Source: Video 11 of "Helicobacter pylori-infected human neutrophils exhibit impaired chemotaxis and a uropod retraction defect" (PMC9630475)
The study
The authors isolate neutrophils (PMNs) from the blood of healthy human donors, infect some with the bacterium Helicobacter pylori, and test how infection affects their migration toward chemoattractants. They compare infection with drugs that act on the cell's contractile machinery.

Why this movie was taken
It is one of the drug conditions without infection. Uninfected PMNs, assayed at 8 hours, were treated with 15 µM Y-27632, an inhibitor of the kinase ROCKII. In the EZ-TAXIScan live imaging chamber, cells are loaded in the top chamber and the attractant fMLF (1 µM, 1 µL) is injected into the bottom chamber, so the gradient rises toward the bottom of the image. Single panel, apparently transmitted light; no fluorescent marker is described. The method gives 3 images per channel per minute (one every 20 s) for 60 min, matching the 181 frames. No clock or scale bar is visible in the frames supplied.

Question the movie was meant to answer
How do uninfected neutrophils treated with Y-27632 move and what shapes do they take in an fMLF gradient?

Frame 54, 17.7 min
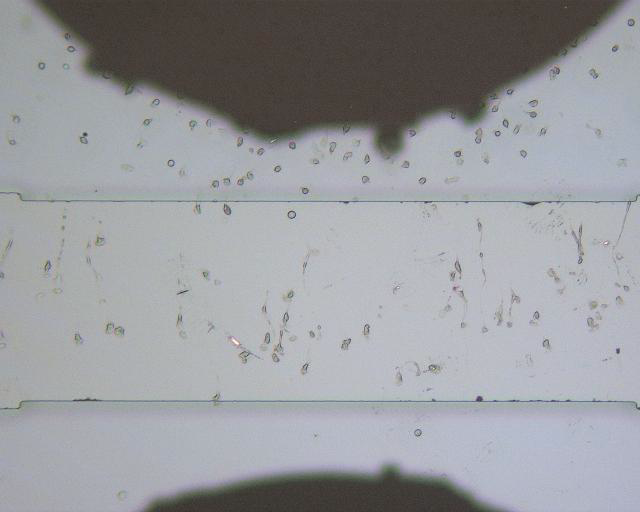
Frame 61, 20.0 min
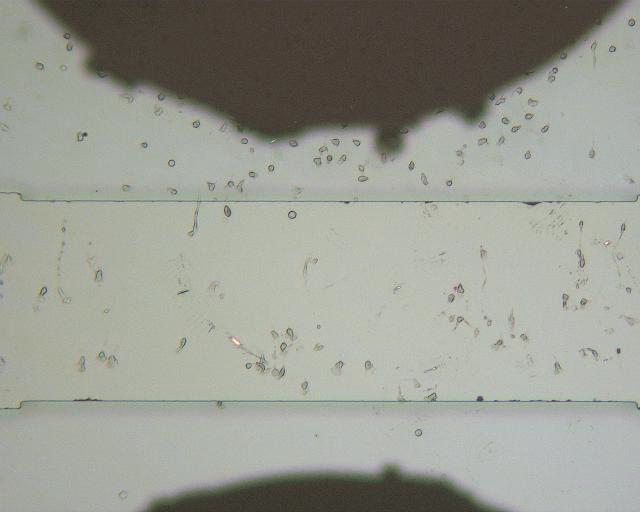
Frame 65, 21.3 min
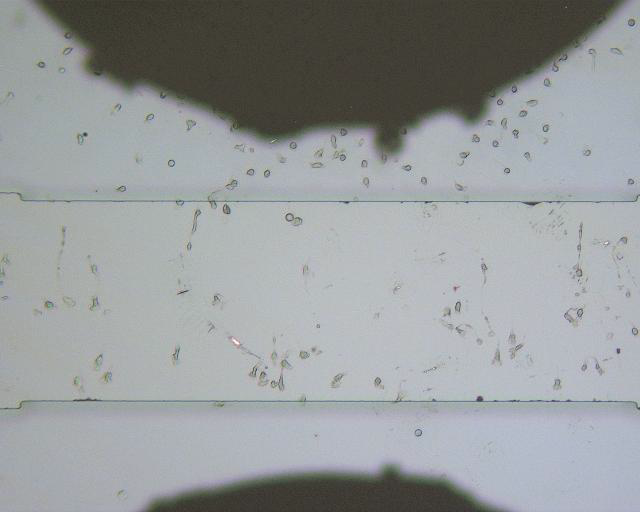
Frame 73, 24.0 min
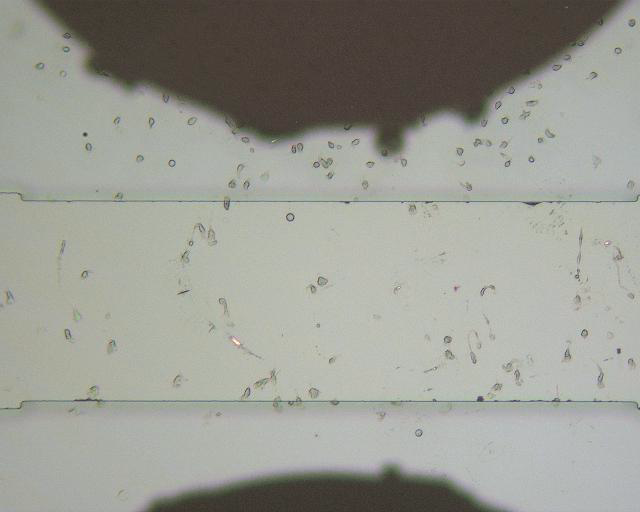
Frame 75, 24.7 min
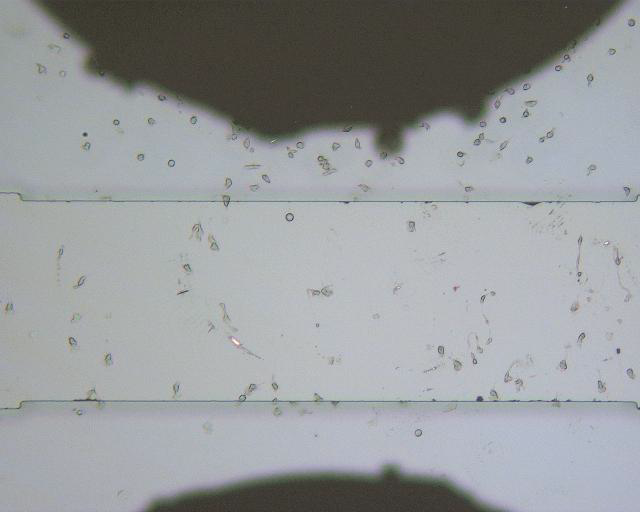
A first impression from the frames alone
The rear of a stretched neutrophil seems to become a separate crawling body. Seen: between about 17 and 21 min the rear swelling slides along a thread with two or more swellings. By 24 min it has bent into an arch. One end then shrinks to a knob, spreads again, takes over the dense body and leaves by about 28 min as a polarised body with a long curved tail. The strand appears to trace back to one oval body at 3-4 min. Inference: with ROCK inhibited, a cell whose front outruns its rear may tear into two motile parts, and the rear part can build a new front that reads the gradient. Established: neutrophil fragments without a nucleus can crawl. A hidden trailing cell is not excluded.

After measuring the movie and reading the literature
A stretched neutrophil restarts from its back end
In one white blood cell treated with a blocker of contraction, the stuck back part of a long beaded strand began to crawl, spread a new front and moved off, leaving a smaller pale piece behind.

Two tests this claim needs could not be passed: there is no dye to show one cell or its nucleus, and a thread joining the two pieces could not be measured before frame 70. What follows rests on one strand.

A crawling neutrophil must pull its rear after it. Here ROCK, which drives that contraction, is inhibited and many cells become long beaded threads. The reported strand is real. It starts as a body near the upper wall (frames 7-8) smaller than its neighbour. Its front crawls down while its rear stays near the wall.

The rear stays still until about frame 50, then moves at 3-4 pixels per frame and takes up the beads on its path. A pale lower piece, followed by eye from the old front, stalls. At frames 71-74 the rear body bends into an arch; a thin end becomes a knob, spreads, and receives the dense mass by frame 87. A polarised body then leaves with a long tail.

The sizes change the reading. The departing part is the larger: 150-180 pixels, against 43-67 for the pale piece, or roughly 190-230 against 60-107 by another segmentation. I therefore favour the main body re-forming a front and leaving its old one behind, over a small rear fragment gaining independence. Only one motile part was seen.

Several results go against this. Area and contrast rose during frames 7-11, and the strand later held more contrast than its origin. A neighbour touched it at frames 13-15. No thread was measurable at frames 50-68, so an early tear is possible, and the remnant met the tail again near frames 94-97. A hidden second cell is not excluded. Gradient sensing, the place of the nucleus and the role of ROCK are untested.

In the neighbouring strand a dense rear overtakes a pale front along a U-shaped tether (frames 62-94); its end was not scored. The full sequence was followed in 0 of 5 other movies. Stretched or two-ended shapes appear in 4 of 4 examined closely, including untreated Video 3, and the length measure did not separate drug from control late in the movie.

The source paper shows the fixed counterpart: dumbbells with ruffles at one or both ends (Figs 5A, 7). The nearest opened paper reports dendritic cells rupturing into motile pieces (PMC7265309). This is at most a new case of a known kind. Nuclear and mixed membrane dyes would decide.

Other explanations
1. Tearing into two parts before the rear restarted, as the first reader proposed (about 0.25). For: no thread measurable at frames 50-68. Against as 'two motile parts': the pale piece hardly advances, so one motile part was seen. If true, the moving part is still the larger one.
2. Two cells in the strand (about 0.15). For: the added contrast at frames 7-11, contact at 13-15, and a departing body that is itself the size of a whole cell. Against: origin smaller than its neighbour; no second cell seen entering in frames 7-52.
3. Plain delayed tail retraction (included in the early phase; alone about 0.05 or less). For: the slide at frames 50-70. Against: arch, knob and sideways exit.
4. Passing particle or artefact (<0.02): a small round particle touches another strand top at about frames 31-34 and leaves.
Values are judgements and 1 overlaps with the best explanation.

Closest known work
Nearest opened: PMC7265309 (Kopf 2020; passages). Dendritic cells lacking microtubules keep competing protrusions until they rupture into motile pieces; Lfc-/- cells auto-fragment into migratory cytoplasts in over 25%; Y-27632 plus nocodazole also loses coherence in collagen. Same: failed retraction, competing ends, loss of coherence. Different: cell type, gels or branched channels, microtubule or Lfc loss.
PMC9630475 (source; passages): same cells and drug, two-ended dumbbells, fixed.
What is left as new: a live sequence, in one human neutrophil strand on a flat terrace with Y-27632, in which the larger rear part restarts and a smaller pale piece stays.
Not opened (search openings only): PMC4552846 (cut anucleate leukocyte fragments bleb); PMC13105093 (neutrophil cytoplasts after vital NETosis). Older neutrophil-fragment and ROCK tail-retraction papers are known from memory only and were not tested.

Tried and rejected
- Strands near x 310 and x 63 were not the described case.
- Early automatic segmentation merged cells with the wall or printed nothing; a check uses hand-set boxes, which are subjective.
- The a check reference (median 168 px, n=39) was selected for area above 150 px, so it cannot show that a body is whole-cell sized. The less selected reference of a check (n=166, area above 50 px) has median 118 px and 75th percentile 167.
- Dense-body track rejected after frame 80 (jumps to the knob).
- Thread test: flanks hold other cells before about frame 66 and the dense body fills the window at 74-84, so it neither proves nor excludes a tether.
- Drug effect by object length (fraction over 30 px): V11 0.161, control V3 0.145; early 0.277 against 0.179, but late 0.084 against 0.129, the reverse. Others: V7 0.189, V9 0.285, V12 0.205, V4 0.194. No support for a lasting drug-specific effect.
- Not possible here: nucleus or membrane origin of the pieces.

